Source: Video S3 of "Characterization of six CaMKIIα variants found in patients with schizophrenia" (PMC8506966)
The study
The authors take six variants of the kinase CaMKIIα found in patients with schizophrenia and compare them with the normal (wild-type) kinase in biochemical tests, HEK293 cells and cultured rat neurons. One of the properties tested is the interaction of CaMKII with the intracellular tail of GluN2B, an NMDA receptor subunit.

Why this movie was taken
It shows the wild-type kinase in the live-cell co-localization assay, as the reference for the variants. HEK293 cells express GFP-tagged wild-type CaMKII (green) and a membrane-targeted GluN2B C-terminal tail tagged with mCherry (red); overlap of the two appears yellow. Ionomycin (10 µM), which lets calcium into the cell, is added during imaging. According to the methods, cells were imaged every 30 s over 6 min, with ionomycin at 1 min, and images are maximum projections of deconvolved z stacks. The file has 10 frames and no printed clock, so the exact time of each frame and of the addition is unsure. Single merged-colour panel; no scale bar.

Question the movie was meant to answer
Does the distribution of CaMKII relative to the GluN2B tail change after calcium stimulation, and if so how quickly and where in the cell?

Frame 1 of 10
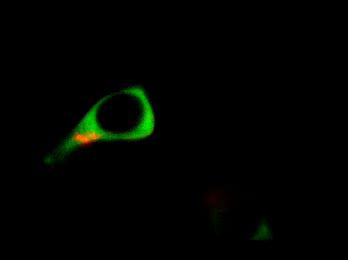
CaMKIIα appears to be at rest in this HEK293 cell. The GFP-tagged kinase fills the cytoplasm smoothly, from the rim around the nucleus into the tapering process, with no puncta. It is absent from the large round nucleus, as expected for a holoenzyme of about twelve subunits, too big to diffuse through nuclear pores; in other work, monomeric forms do enter the nucleus partly (PMC12236485).

Its potential partner, the membrane-targeted GluN2B tail, is mostly concentrated in one patch beside the nucleus, at the base of the process. A much weaker trace follows the cell edge, with one slightly brighter spot on the far side of the nucleus. The patch is probably internal membrane such as Golgi or endosomes, though no organelle marker confirms it. The two signals overlap there, but the kinase is no brighter than in the neighbouring cytoplasm, and part of the patch's outer side shows tail with little kinase. In a projection, cytosolic kinase lying above or below the membrane could produce this overlap without binding.

From other work, calcium-loaded calmodulin displaces CaMKII's autoinhibitory segment, exposing a site that docks onto the GluN2B tail; at synapses this helps retain the kinase near NMDA receptors. Ionomycin will bypass receptors and raise calcium directly, testing whether wild-type kinase leaves the diffuse pool and gathers where the tail is.

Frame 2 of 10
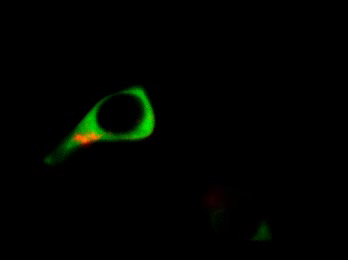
CaMKIIα remains in its resting, diffuse state: the kinase still fills the cytoplasm smoothly, stays out of the nucleus, and forms no puncta or rim along the plasma membrane. The GluN2B tail keeps the same patch at the base of the process, and the patch's outer side still has tail with little kinase, so there is no sign that the tail is drawing kinase in.

This steadiness is informative. A soluble holoenzyme should cross a cell this size within seconds to tens of seconds, so over an interval of probably about 30 s, kinase with an exposed docking site would have had time to reach the patch. The likeliest reading is that calcium is still low and the autoinhibitory segment still covers that site, which fits a frame taken before ionomycin. The movie does not mark the addition, though, so a very early stage before calcium has risen is also possible.

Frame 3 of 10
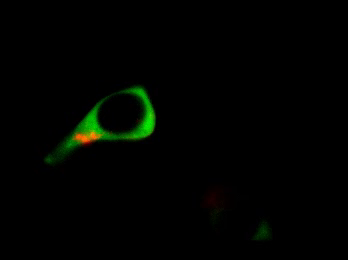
CaMKIIα has still not redistributed: the kinase remains smooth through the cytoplasm and excluded from the nucleus, with no puncta and no gathering on the GluN2B tail. The tail patch at the base of the process keeps its shape, and its outer side still holds tail with little kinase. The faint tail signal along the cell edge has not drawn a rim of kinase either; its slight differences from the last frame are within flicker.

If frames are 30 s apart from time zero, this one falls at about 1 min, close to the ionomycin addition. The kinase is therefore probably still autoinhibited, because the ionophore is either not yet in or has not yet raised calcium enough to load calmodulin. Without a calcium reporter, these cannot be told apart. The three matching frames give a stable baseline, so a later shift of kinase toward the tail would be hard to put down to slow drift.

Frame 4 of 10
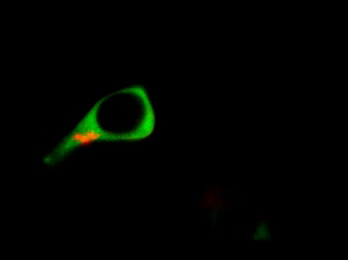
CaMKIIα is still in its diffuse, unbound-looking state. The kinase fills the cytoplasm as smoothly as before, stays out of the nucleus, and has formed no puncta or membrane rim. On the GluN2B-tail patch at the base of the process, the two lobes look slightly more merged, but the nearby cytoplasm has not lost kinase and the patch's outer side still holds tail with little kinase. Recruitment should change both, so the merging is more likely a small rearrangement of the tail-bearing membrane or a slight change in focus.

If frames are 30 s apart from time zero, this is about 1.5 min, some 30 s after the planned ionomycin addition. Either the drug went in later than that count suggests, or calcium has not yet loaded enough calmodulin to uncover the docking site. The neighbouring cell shifts by a similar small amount, so the displacement is not contraction of this cell; it could come from the addition, but does not prove it.

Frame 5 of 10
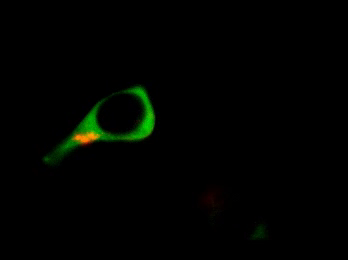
CaMKIIα now seems to be starting to gather on the GluN2B tail. Kinase signal rises across the tail patch at the base of the process, including most of its outer side, which until now held tail with little kinase and keeps only a thin kinase-poor fringe. The cytoplasm beside the patch dims slightly, as it should if kinase is drawn from the soluble pool, though bleaching could add to that. Bleaching would not raise kinase signal in the patch, and the tail there stays bright, so simple loss of tail is an unlikely cause of the greater overlap. A small shift in focus or membrane position could still contribute.

The likely cause is that calcium has risen enough for calmodulin to open some kinase subunits and expose their docking site. Counting 30 s per frame from zero, this is about 2 min, or 1 min after the planned ionomycin addition. Most kinase is still diffuse, and no clear rim has formed along the cell edge, where tail is sparse.

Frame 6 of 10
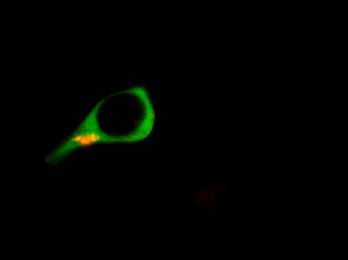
CaMKIIα continues to accumulate on the GluN2B tail, which strengthens the reading that docking began in the last frame. The kinase signal on the patch rises by about a tenth while the tail signal there stays level, most clearly in the lobe facing the nucleus and the upper edge of the opposite lobe, and the cytoplasm around the nucleus dims a little. A gain at the tail with a loss elsewhere is what transfer from the soluble pool to a membrane-held one should look like. Some of the dimming may be bleaching or a focus change, since a faint neighbour almost loses its kinase signal in this step, but neither would easily brighten kinase only where the tail is.

The cell's outline also starts to change: the process tip draws back toward the patch by roughly 7%, which may account for the dimming at the end of the process. The patch moves only slightly.

The rise is gradual, although diffusion across the cell should be fast. Calcium-calmodulin activation, or binding itself, therefore probably sets the pace. Most kinase remains diffuse and outside the nucleus. No distinct kinase rim has formed along the cell edge, so detectable recruitment is still confined to where the tail is dense.

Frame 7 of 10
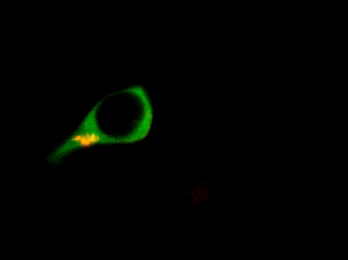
CaMKIIα keeps docking onto the GluN2B tail, and recruitment now reaches almost the whole patch. The kinase signal rises again relative to the tail, and the outer side, the last part to hold tail with little kinase, is mostly filled, leaving only a thin fringe. The patch keeps its shape, so kinase appears to be joining tail-bearing membrane already there, and a third successive rise makes a chance focus change less likely.

The soluble pool dims only slightly and still fills the cytoplasm. Either few kinase subunits are in a binding-competent state, or the concentrated tail offers too few sites to empty the pool; this movie cannot separate these. The sparse tail along the cell edge still gathers no distinct kinase rim.

The cell's two ends draw in: the process tip moves about a tenth closer to the patch, and the far cell edge moves inward slightly. The patch itself stays in place, so drift of the whole field is not the cause. Calcium-driven contraction of cortical actin is possible, and ionomycin causes it in other cells (PMC9913253), but nothing here reports actin or myosin, and a focus change could also contribute.

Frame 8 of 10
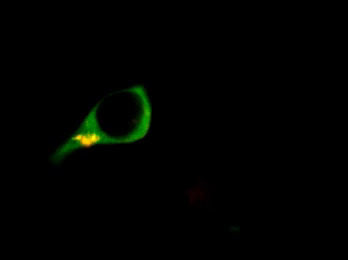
CaMKIIα is still being captured by the GluN2B tail, with no plateau yet. The kinase signal rises by about another tenth across the patch while the tail signal stays level. The gain is largest in the outer, central part and in the arm pointing into the process; the lobe facing the nucleus, filled earlier, gains less. The cytoplasm dims further, consistent with more transfer from the soluble pool plus some bleaching. A faint tail-bearing speck now stands out just above the patch, but kinase there is not clearly brighter than around it. On the far side of the nucleus, the tail spot present from the start shows a modest local excess of kinase, so small tail-bearing membranes may be capturing kinase as well.

By the 30 s count, this is about 2.5 min after the planned ionomycin addition. In other work, binding to GluN2B makes CaMKII activity independent of calcium, and CaMKII–GluN2B clusters in HEK293 cells partly outlast calcium removal (PMC11563194); this could let bound kinase build up, though the movie does not test release. The cell edge still lacks a distinct kinase rim. The process tip draws in again by about a tenth while the patch hardly moves, so the process really looks shorter, but whether by contraction or a change of focus is not shown.

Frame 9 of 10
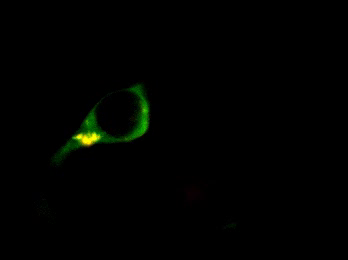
CaMKIIα makes its clearest step yet from the soluble pool onto the GluN2B tail. Kinase on the patch rises by about 17%, to roughly three times the level in the adjacent cytoplasm, including the central part that lagged before, and only a thin tail-rich fringe remains on the outer side. About a fifth of the patch has reached the display limit for kinase, so further binding will be hard to see there.

The cytoplasm around the patch and along the process dims by about 15–20%, more than in earlier steps, while the far side of the nucleus hardly dims. Uniform bleaching would not give this pattern; transfer to the tail fits, though a change in cell thickness or focus could add to it. The tail-bearing speck above the patch now holds more kinase than its surroundings, and the faint tail spot on the far side of the nucleus, present from the start, has become a clear kinase spot at nearly twice the local level. Minor tail-bearing membranes are therefore probably capturing kinase too. No continuous rim forms along the cell edge.

The far edge moves inward a little more, while the process tip keeps its distance from the patch, so the process has stopped shortening in this step.

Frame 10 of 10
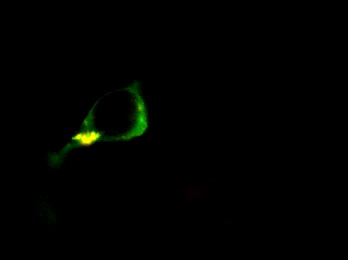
CaMKIIα remains gathered on the GluN2B tail, and the measurable gain slows in this last frame. Kinase on the patch rises by only about 7%, less than half the previous step, and the patch is almost uniformly filled with both signals, with only a trace of tail-rich fringe. Over a third of the patch is at the display limit for kinase, so this slowing may not be a true plateau. The cytoplasm above the patch, beneath the nucleus and along the process dims again, by about a fifth close to the patch. Small co-labelled spots above the patch and on the far side of the nucleus stand out more, partly because the soluble background is falling.

The cell also reshapes: its far side narrows and becomes angular, while the process thins to a neck with a wider tip that now lies slightly farther out. Since the tip no longer draws in, simple contraction looks less likely; calcium-driven cytoskeletal change is possible, as is a focus shift. The brightest kinase in the far cytoplasm lies on tail-bearing spots, consistent with local capture; thickening of the narrowed side may explain the slight brightening around them.

Overall, wild-type kinase shifts gradually over several frames, chiefly to the dense internal tail patch, leaving a soluble pool and no continuous edge rim.

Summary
CaMKIIα is a roughly twelve-subunit kinase whose autoinhibitory segment covers its GluN2B docking site at low calcium. From other work, calcium-loaded calmodulin uncovers that site. At first the wild-type kinase was smooth in the cytoplasm and excluded from the nucleus, while the GluN2B tail sat mainly in a patch beside the nucleus, probably internal membrane. Counting 30 s per frame from zero, this held through frames 1–4 (0–1.5 min), with kinase on the patch no brighter than in the adjacent cytoplasm. Kinase began gathering on the patch in frame 5 (about 2 min, or 1 min after the planned ionomycin addition), at about 1.3 times the adjacent cytoplasm. It rose steadily to about twofold in frame 8 and made its largest step in frame 9 (threefold). Frame 10 added less on the patch, with over a third of it at the display limit, while the cytoplasm fell further. Transfer of soluble kinase to the tail explains the gain best, but not all of the dimming: the patch gains only about a fifth of the signal lost elsewhere. Projections and clipped signal do not conserve total intensity, and bleaching, cell thickness or focus probably add. The cell's ends also drew in from frame 6, and the cell reshaped late. Times are uncertain because neither frame times nor the addition are marked, and ten frames at 30 s span less than the stated 6 min.

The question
The movie answers partly. Wild-type CaMKIIα does change distribution: the correlation between kinase and tail across the cell stays near 0.1 in frames 1–4, then climbs to about 0.85 by frames 9–10. The location is clear: mainly the dense perinuclear tail patch, with a few small tail-bearing spots and no continuous rim at the cell edge. The speed is less clear. Recruitment is first visible between frames 4 and 5 and builds over about 2.5 min, but the delay after ionomycin cannot be measured, and clipped signal hides any plateau. In another movie of the same paper that appears to show this assay, the correlation rises only from about 0.4 to 0.55, so the strong rise here is not inevitable; which kinase that cell expresses was not established. This is one cell without a calcium reporter, and projected overlap does not prove direct binding.

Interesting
1. Kinase gathers on an internal patch rather than in a rim at the cell edge. Tail held on Golgi or endosomes may be as available to CaMKII as tail at the surface. Other work describes this tail as rather dispersed in HEK cells (PMC7384616), so such a dense patch may not be typical. The location is fairly certain, the organelle is not. Golgi, endosome and plasma-membrane markers would identify it.

2. Recruitment is gradual and incomplete, although diffusion should be fast. Calcium-calmodulin activation or slow binding could set the pace, and limited tail sites could leave kinase soluble. I am moderately sure of the slow rise, unsure of the cause. A calcium reporter, graded tail expression and photobleaching recovery on the patch would separate these; calcium chelation would test release.

3. The process tip draws about a quarter closer to the patch between frames 5 and 8, then in frame 10 the far side narrows and the process forms a neck with a slightly extended tip. The patch stays nearly in place, so drift does not explain this. Calcium-driven cytoskeletal change is possible, and ionomycin contracts cortical actin in other cells (PMC9913253), but a focus change remains a real alternative, so confidence in the cause is low. A membrane dye, an actin reporter, full z stacks and vehicle controls would test it.

